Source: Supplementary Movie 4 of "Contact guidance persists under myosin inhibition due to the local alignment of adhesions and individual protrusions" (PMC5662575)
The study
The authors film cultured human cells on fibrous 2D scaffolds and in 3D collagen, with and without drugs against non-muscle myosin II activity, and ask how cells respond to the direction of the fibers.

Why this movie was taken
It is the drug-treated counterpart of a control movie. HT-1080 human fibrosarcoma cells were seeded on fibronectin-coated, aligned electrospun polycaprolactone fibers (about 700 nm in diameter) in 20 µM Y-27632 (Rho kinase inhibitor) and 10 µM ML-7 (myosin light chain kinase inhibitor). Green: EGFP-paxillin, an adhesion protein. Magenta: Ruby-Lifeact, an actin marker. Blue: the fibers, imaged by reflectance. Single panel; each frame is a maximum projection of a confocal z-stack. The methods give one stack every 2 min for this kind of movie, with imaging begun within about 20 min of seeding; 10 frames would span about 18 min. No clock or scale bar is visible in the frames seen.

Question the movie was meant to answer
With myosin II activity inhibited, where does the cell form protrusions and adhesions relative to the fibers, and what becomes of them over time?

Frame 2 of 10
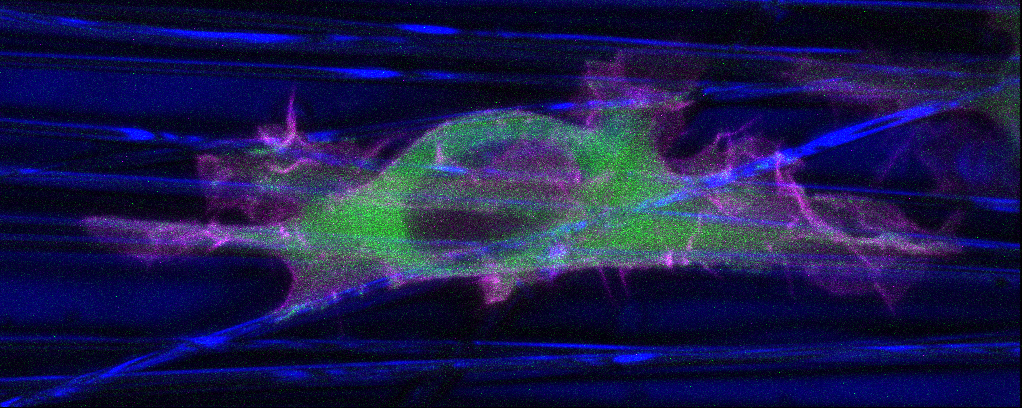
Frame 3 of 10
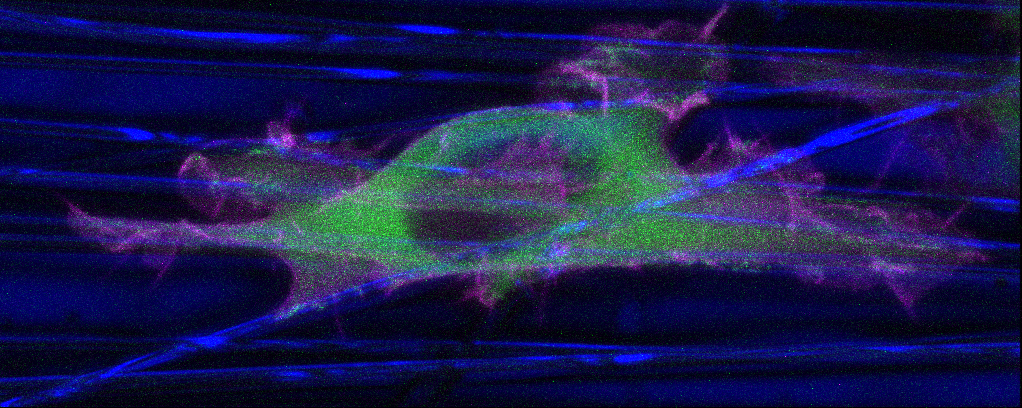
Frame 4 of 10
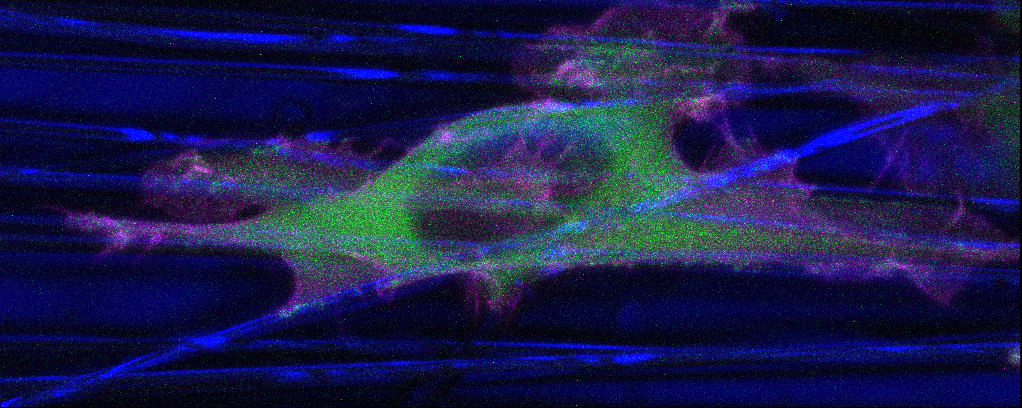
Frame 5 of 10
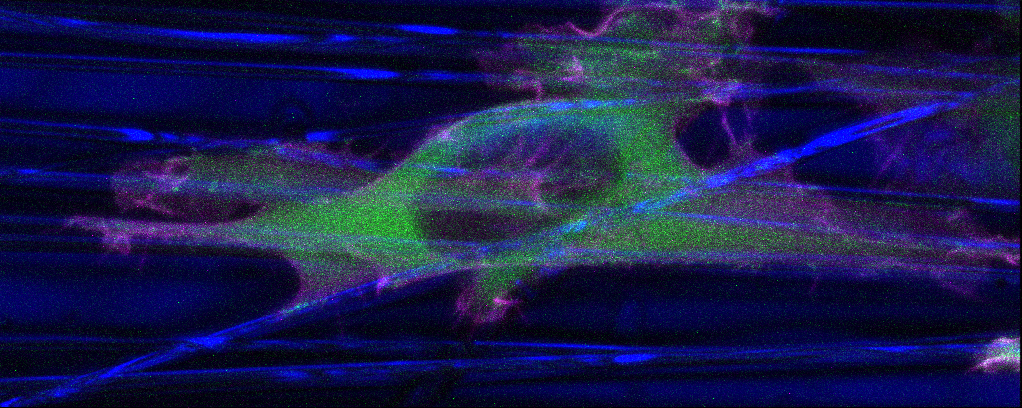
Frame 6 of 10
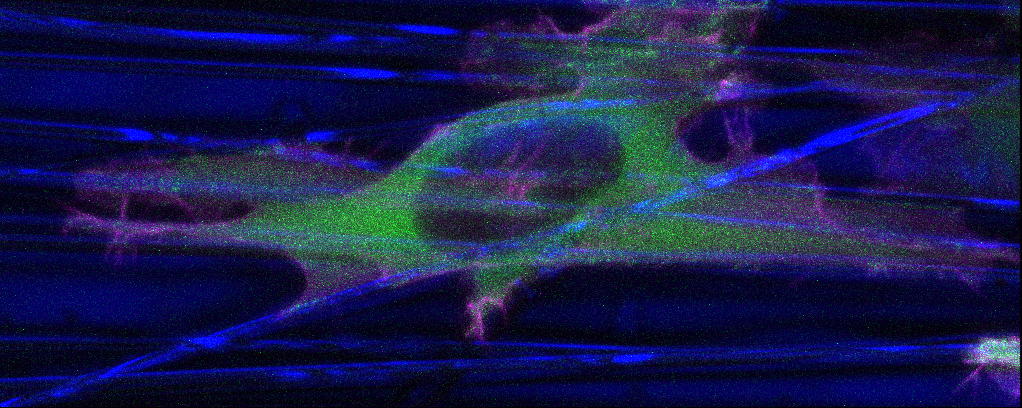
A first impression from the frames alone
A smooth concave edge advances into an open gap under myosin II inhibition. Seen: after the strands enclose this gap, the rounded inner margin of the cell moves steadily into it from frame 2 to frame 10, while the fibers beside it stay fixed. A thin Lifeact rim lines the margin and paxillin-containing cytoplasm follows. The notes treat concave edges as signs of retraction, which fits the corner on the oblique fiber; here the same shape belongs to an edge that gains ground. Known: concave edges over non-adhesive gaps are often discussed in terms of contractile actin cables or line tension. Inference: webbing between two anchored protrusions may fill by polymerization from the fiber contacts or by cytoplasmic inflow with little myosin pull. A residual contractile rim, or the nearby neighbor's lamella, could also contribute.

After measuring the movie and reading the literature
Concave cell edge fills gap, drug or not
In one drug-treated cell a smooth inward-curving edge advances about 4 micrometres into a gap between fibers in 16 minutes, but both comparable edges in the one untreated cell advance too, and faster, so the drug is not needed for it.

Spreading cells often send out two neighboring protrusions and then fill the crotch between them. The question was whether the smooth concave edge in this crotch does something unusual when myosin II is inhibited. What drives the edge could not be tested: there is no z-stack, myosin marker, traction or perturbation.

The movement itself is real, for one margin in one cell. Fibers drift less than a pixel, while the margin advances 43 pixels, about 4.3 um, in frames 2-10, or 0.27 um/min, at every threshold tried. The arc stays smooth with a thin Lifeact rim. The advance begins before thin strands enclose the gap and outlasts them, correcting the first reader.

The decisive comparison is the one untreated cell, Movie 3. Both of its concave margins advance, at about 0.38 and 0.6 um/min, and one gap closes. So the drug is not required. With one cell per condition, nothing can be said about whether it changes the speed. Concavity does not predict direction either: in the drugged cell two of three concave margins advance and the lower-left one retracts about 2.5 um. In blebbistatin (Movie 5) one margin is static and another web fills with a partly convex front, which I do not count as a clear repeat.

Two measurements go against a simple account. In the drugged cell nucleus and margin move together in frames 5-10, keeping a 5-6 um strip, suggesting that body shift contributes. In the untreated lower-left gap, however, the margin outruns the nucleus, so edge-led filling is at least as plausible. Also, the drugged margin's actin rim (1.15-1.64 times interior) is brighter than that of the untreated upper-right arc (0.84-1.06). Stress fibers and thickness confound this ratio, but a residual tensile rim is not excluded. The rim fades in frames 9-10 while the edge still moves.

The paper shows this gap in Fig. 3a without comment. Its quantification in Figs 4 and 5 concerns adhesions and protrusion fate, not edges. The legends of Fig. 6 and S2 already say that lamellae often stretch between protrusions anchored to nearby fibers in blebbistatin. Later work shows bridging of non-adhesive gaps with blebbistatin plus Y-27632, and modelling with MDCK colonies describes advancing concave fronts through contractile cables. What remains is a rate and a radius for a few margins. The observation is confirmed; the suggestion that strong myosin pull is not needed is compatible with it, while any special link to inhibition is not supported. Ordinary, and of low interest.

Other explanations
R1. Polymerization or zipping along the two fiber contacts leads and the body follows: about 40%. For: thin Lifeact rim; in the untreated cell an edge outruns the nucleus. Against: no ruffle at this margin; bright cytoplasm right behind it. Untested.
R2. Residual contractile rim (purse string): about 12%. For: smooth arc; rim somewhat brighter than in the untreated cell. Against: ROCK and MLCK inhibitors; the rim fades in frames 9-10 while the edge still advances. Residual myosin not measured.
R3. Myosin inhibition specifically permits advance: about 3%. Against: 2 of 2 margins in the untreated cell advance. One cell per condition, so a quantitative drug effect on speed cannot be tested.
R4. Margin climbs an unseen fiber or rests on the neighbor: about 10%. The scaffold is 20 um thick. The space ahead is dark in green and red. Not testable in a projection.
R5. Drift, threshold or display artefact: excluded.
R1, R2, R4 and body shift can overlap, so these do not sum to one.

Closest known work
PMC5662575 (source, opened, read in large part) is nearest: lamellae stretching between anchored protrusions under blebbistatin, qualitatively. Left as new: only a rate and radius for single margins and the untreated comparison.
PMC7511357 (opened by passages): cells bridge non-adhesive 4-16 um gaps between fibronectin stripes; blebbistatin + Y-27632 lets them reach further stripes. Same: gap bridging with myosin/ROCK inhibited. Differs: flat stripes, leading-edge protrusion, not a lateral concave crotch.
PMC10482382 (opened by passages): concave fronts advance by contractile actin cables. Same: concave fronts advance. Differs: MDCK colonies and modelling, contractile mechanism.
PMC12527913 (abstract only): purse-string-like movement at concave epithelial edges.
Searches for older single-cell actomyosin-bridge papers did not return them; not tested.

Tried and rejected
Drift, saturation, threshold: rejected. Curvature trend: none after the crotch formed. Growing rim as purse-string evidence: rises, then falls. Steepest-gradient nuclear edge: unreliable, replaced by half-height tracking, frames 5-10 only. Nuclear coupling as a general rule: came out against. Left-gap advance of 11 um, in my first draft: includes a jump at frame 8, so cut to 6 um in frames 1-7. Movie 5 as a clear repeat: withdrawn, since its web front is partly convex and the other margin is static. Control lower-left front: automated values are lost at frame 7; in a check higher thresholds and frame 6 catch the nucleus or a new lamella and are unusable. Movies 1 and 2: too coarse.

